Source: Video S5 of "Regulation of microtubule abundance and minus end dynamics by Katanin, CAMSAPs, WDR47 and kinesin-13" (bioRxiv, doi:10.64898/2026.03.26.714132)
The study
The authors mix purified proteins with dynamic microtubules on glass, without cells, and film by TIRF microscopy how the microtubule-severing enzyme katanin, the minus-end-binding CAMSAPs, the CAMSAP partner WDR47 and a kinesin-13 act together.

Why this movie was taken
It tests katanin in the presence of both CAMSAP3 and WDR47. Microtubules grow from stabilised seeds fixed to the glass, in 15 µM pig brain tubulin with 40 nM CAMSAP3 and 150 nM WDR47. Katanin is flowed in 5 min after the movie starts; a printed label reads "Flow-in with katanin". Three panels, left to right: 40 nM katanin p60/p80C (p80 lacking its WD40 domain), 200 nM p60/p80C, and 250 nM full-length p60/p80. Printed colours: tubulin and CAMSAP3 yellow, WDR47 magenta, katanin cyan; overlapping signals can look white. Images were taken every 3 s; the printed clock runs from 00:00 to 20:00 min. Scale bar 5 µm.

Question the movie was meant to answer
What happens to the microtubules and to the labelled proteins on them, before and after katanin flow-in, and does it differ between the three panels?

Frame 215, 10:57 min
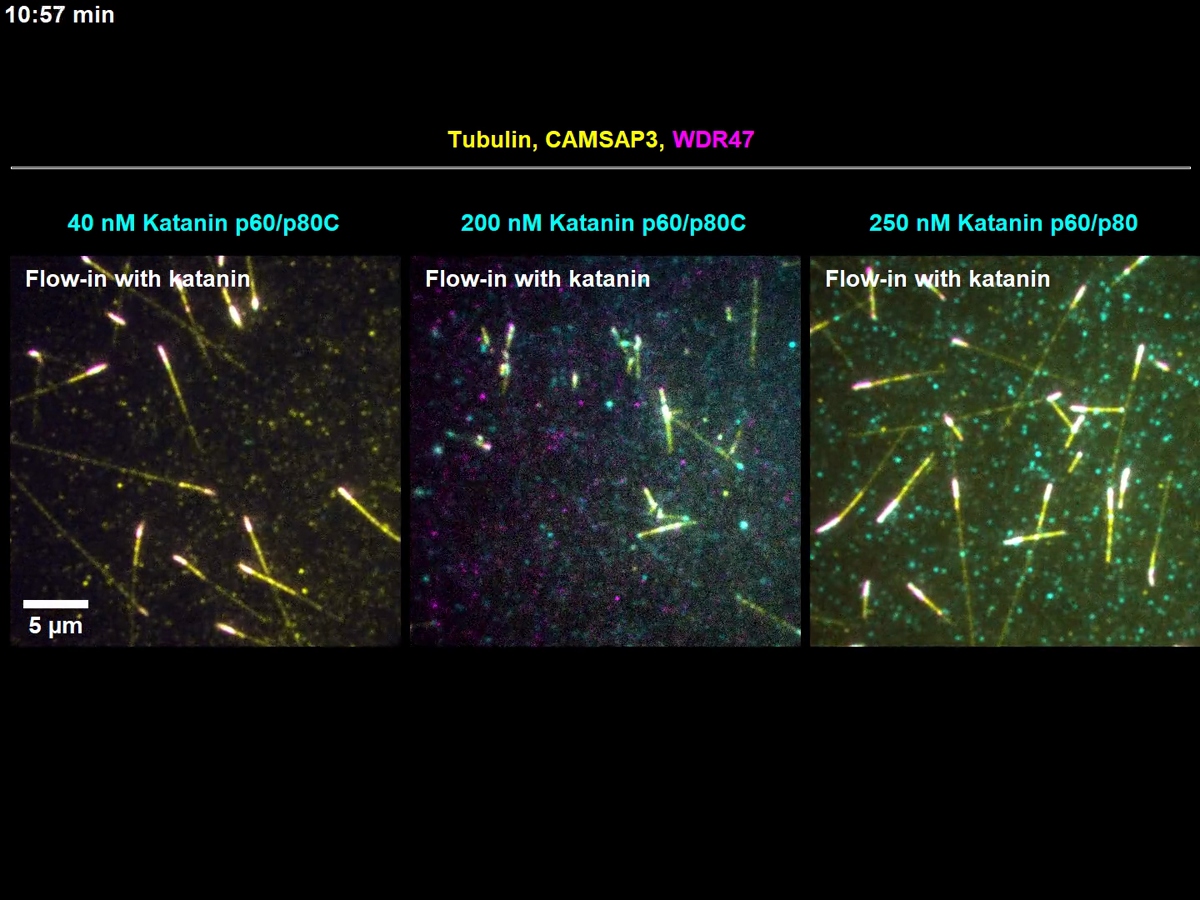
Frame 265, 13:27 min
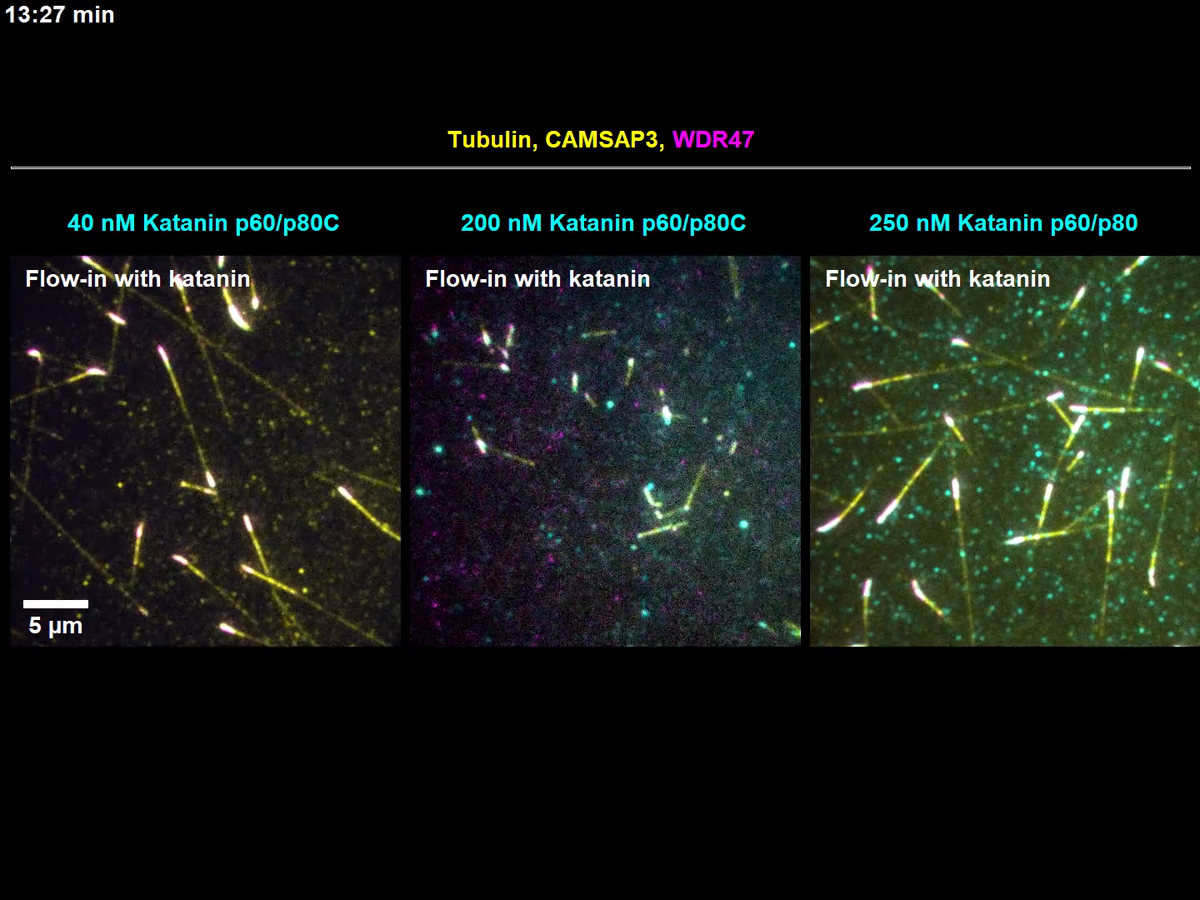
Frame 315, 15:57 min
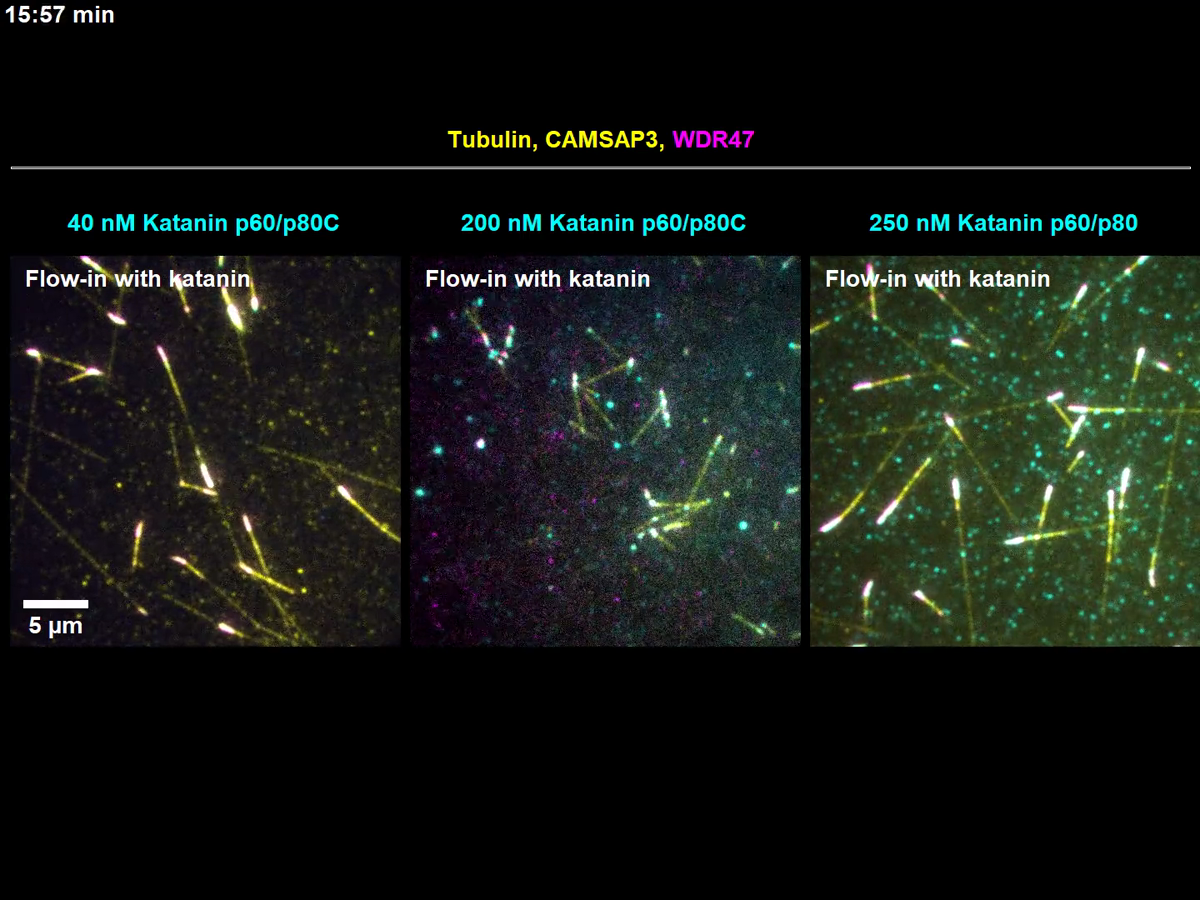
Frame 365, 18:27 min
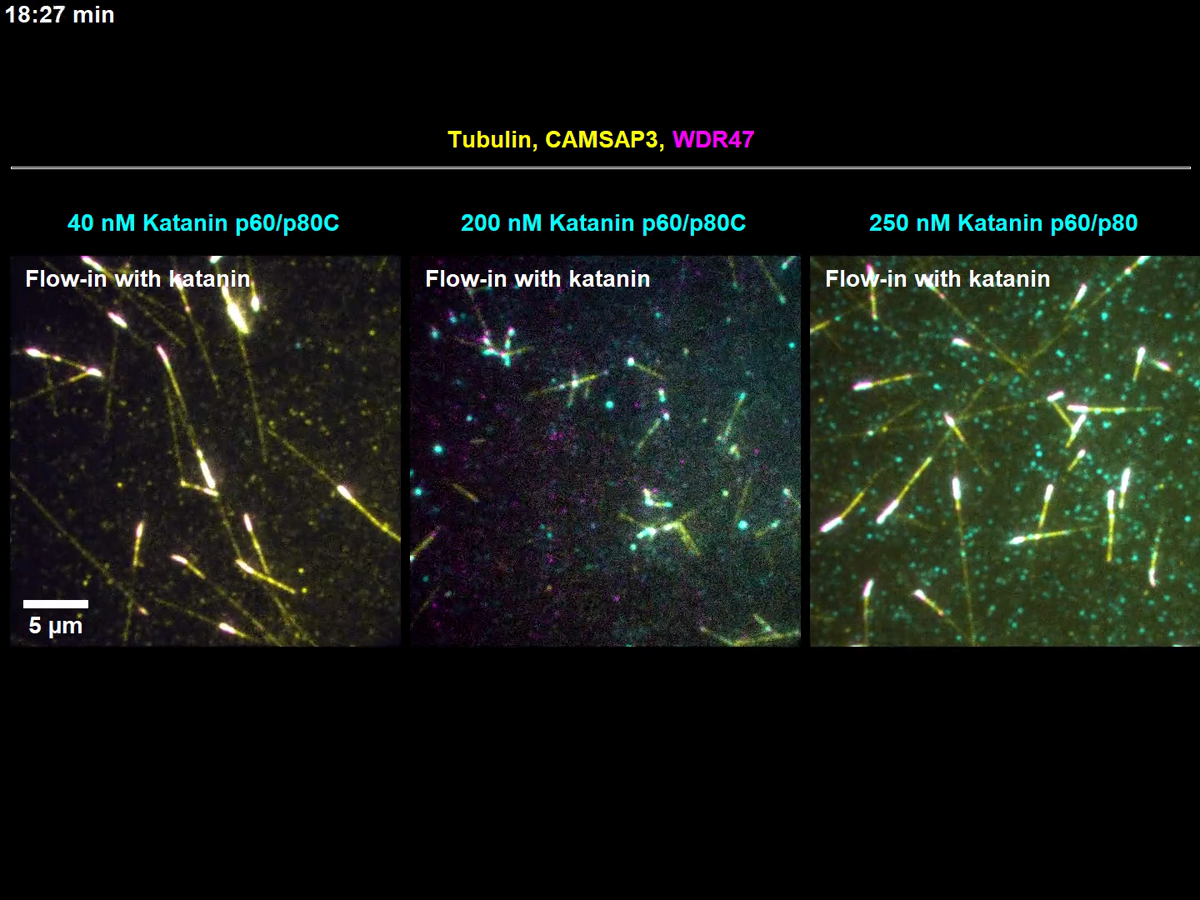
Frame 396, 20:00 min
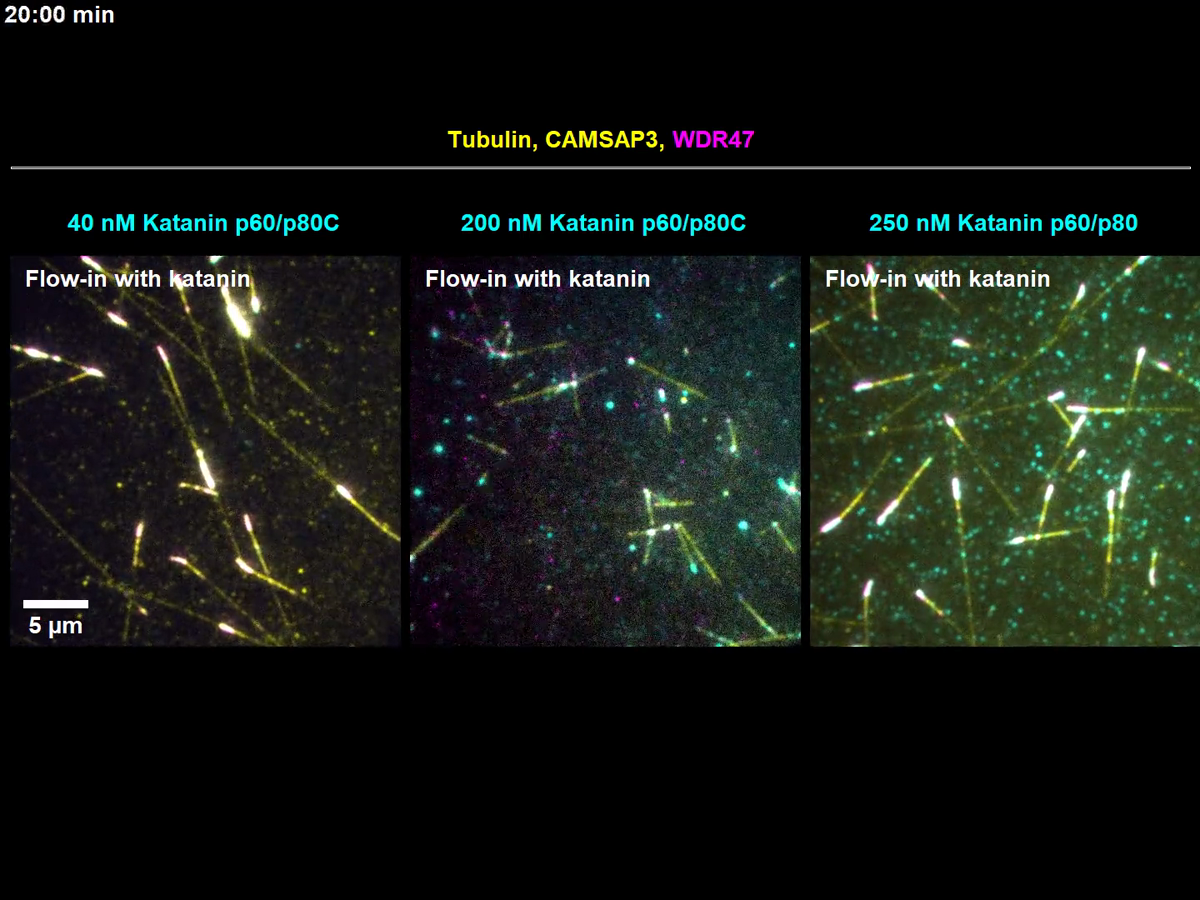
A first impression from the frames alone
Severed remnants stay together and become aster-like, multi-armed nucleation centres. Seen: single straight seeds are reduced to bright spots carrying katanin, WDR47 and tubulin/CAMSAP3. Instead of dispersing, several sites then send out three or more thin extensions in different directions, clearest at 15:57 and 18:27-20:00. Known: cut pieces can act as templates, and CAMSAPs stabilise their minus ends. Inference: WDR47, CAMSAP3 and katanin may hold the pieces together, so a severing reaction builds a non-centrosomal organising centre. This goes beyond simple destruction or simple amplification. Surface tethering of pieces is the main alternative.

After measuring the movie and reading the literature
Cut microtubule stubs regrow in several directions
After a high dose of the cutting enzyme katanin, pieces of some surface-fixed microtubules stay in place and regrow one to a few arms, a sparse version of the branched amplification that the paper already shows without the protein WDR47.

The strong form of the finding, severed remnants becoming multi-armed asters held together by WDR47, did not survive. Of 12 pre-flow microtubule pieces in the 200 nM panel, 6 carry two or more arms in at least one late frame, against 0 of 12 before katanin, but only 1 of 12 reaches three by a strict count, and unattached filaments outnumber attached ones (16 v 10 at frame 394). By eye the clusters have about 2-4 arms, but two of the three clusters contain two seeds, and arms from neighbours and free pieces add to the effect. Tests of what holds the pieces together (surface attachment, omission of CAMSAP3, a plus-end marker) cannot be run on these movies.

A weaker form is real. Katanin erodes the microtubules: footprint coverage falls from 0.56 to 0.26 while the neighbouring panels hardly change, and 72-94% of bright pixels from frame 271 on remain on the old footprint against 3.4% by chance. Seven of seven selected arm kymographs show an edge moving outward from a fixed spot. Three could be fitted, at 1.91-2.05 um/min, far faster than the paper's CAMSAP3 minus ends at about 0.1 um/min. Plus-end-out arms are therefore likely, but inferred.

WDR47 is not needed for such structures. In 3 of 4 other movies, all without WDR47, severed seeds give branched or much denser brushes, and Fig. 3C counts them at 250 nM full-length katanin. At 200 nM without WDR47 the pieces vanish. The simplest reading is that WDR47 restrains katanin enough for biotin-tethered pieces (Methods) to survive and regrow. Extra stickiness from CAMSAP3 and katanin remains possible and untested.

The paper contains this. Fig. 6G prints this field with its arms, Fig. 6C draws a cut piece regrowing beside its parent with 'little amplification', Fig. 7 calls the condition 'cutting, limited amplification', and the text describes persistent fragments that start brush-like growth at 40 nM without WDR47. Nearest other work that I opened: CAMSAP condensate asters, without severing (PMC9239687), and Wdr47-Camsap-Katanin cooperation on cut seeds in cilia (PMC8490363). What is left is a missing count of arms per seed at 200 nM with WDR47 and the question of what keeps the pieces in place. That is a small point on one field of one movie.

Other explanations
1. WDR47, CAMSAP3 and katanin glue the pieces into an organising centre (first reader). WDR47 as a required glue is contradicted by S2 and S3, which form denser brushes without it. WDR47 is faint at late remnants in Fig. 6G, and its unmixed seed signal goes 24.9 before flow, 34.9 at peak, 21.4 at the end (approximate because of saturation). About 7% as a required glue. CAMSAP3/katanin sticking beside tethering is not excluded, about 40%.

2. Landing or crossing filaments. Supported for part: unattached segments outnumber attached ones late (16 v 10, a check, partly a segmentation effect) and free pieces are seen. It does not explain arms that lengthen from a fixed spot. About 10% as the main cause of the armed look.

3. New nucleation from CAMSAP condensate, as in PMC9239687. Against: 40 nM CAMSAP3 here v a 250 nM threshold for CAMSAP2 there, and no armed hubs before katanin (0 of 12). About 5%.

4. Display artefact or drift. Not supported.

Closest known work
Nearest: the source preprint 10.64898/2026.03.26.714132 (opened): same movie, same event in a still and a schematic. Left over: arms per seed at 200 nM + WDR47, and what holds the pieces.

PMC9239687 (passages opened): radial Cam2-asters from CAMSAP2-tubulin condensates, CAMSAP3 also. Same: CAMSAP-based multi-armed centres. Differs: de novo nucleation, higher CAMSAP, no katanin or WDR47.

PMC8490363 (passages opened): Wdr47, Camsaps and Katanin make ciliary central microtubules from cut seeds. Same proteins and cut-seed logic; differs in being in cilia, with central-pair microtubules, no asters.

PMC10940162 (abstract only): CAMSAPs release microtubules from gamma-TuRC in vitro; no katanin in the abstract.

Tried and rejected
Ring counts across movies are unusable for bright panels: the adaptive threshold collapses in S2 40 nM and late S3 (arms 0.00 and null 0.00 in visibly dense brushes), so cross-movie comparison is by eye. The first tip-rate fit failed entirely; the refit worked for 3 of 7 arms and 2 controls. The control kymograph in a check was misplaced and not used. The strict per-piece count underestimates broken arms. WDR47 unmixing is approximate. Not run because the movies cannot show it: plus-end polarity marker, sparser or no biotin attachment, omission of CAMSAP3 at 200 nM with WDR47, replicate fields.

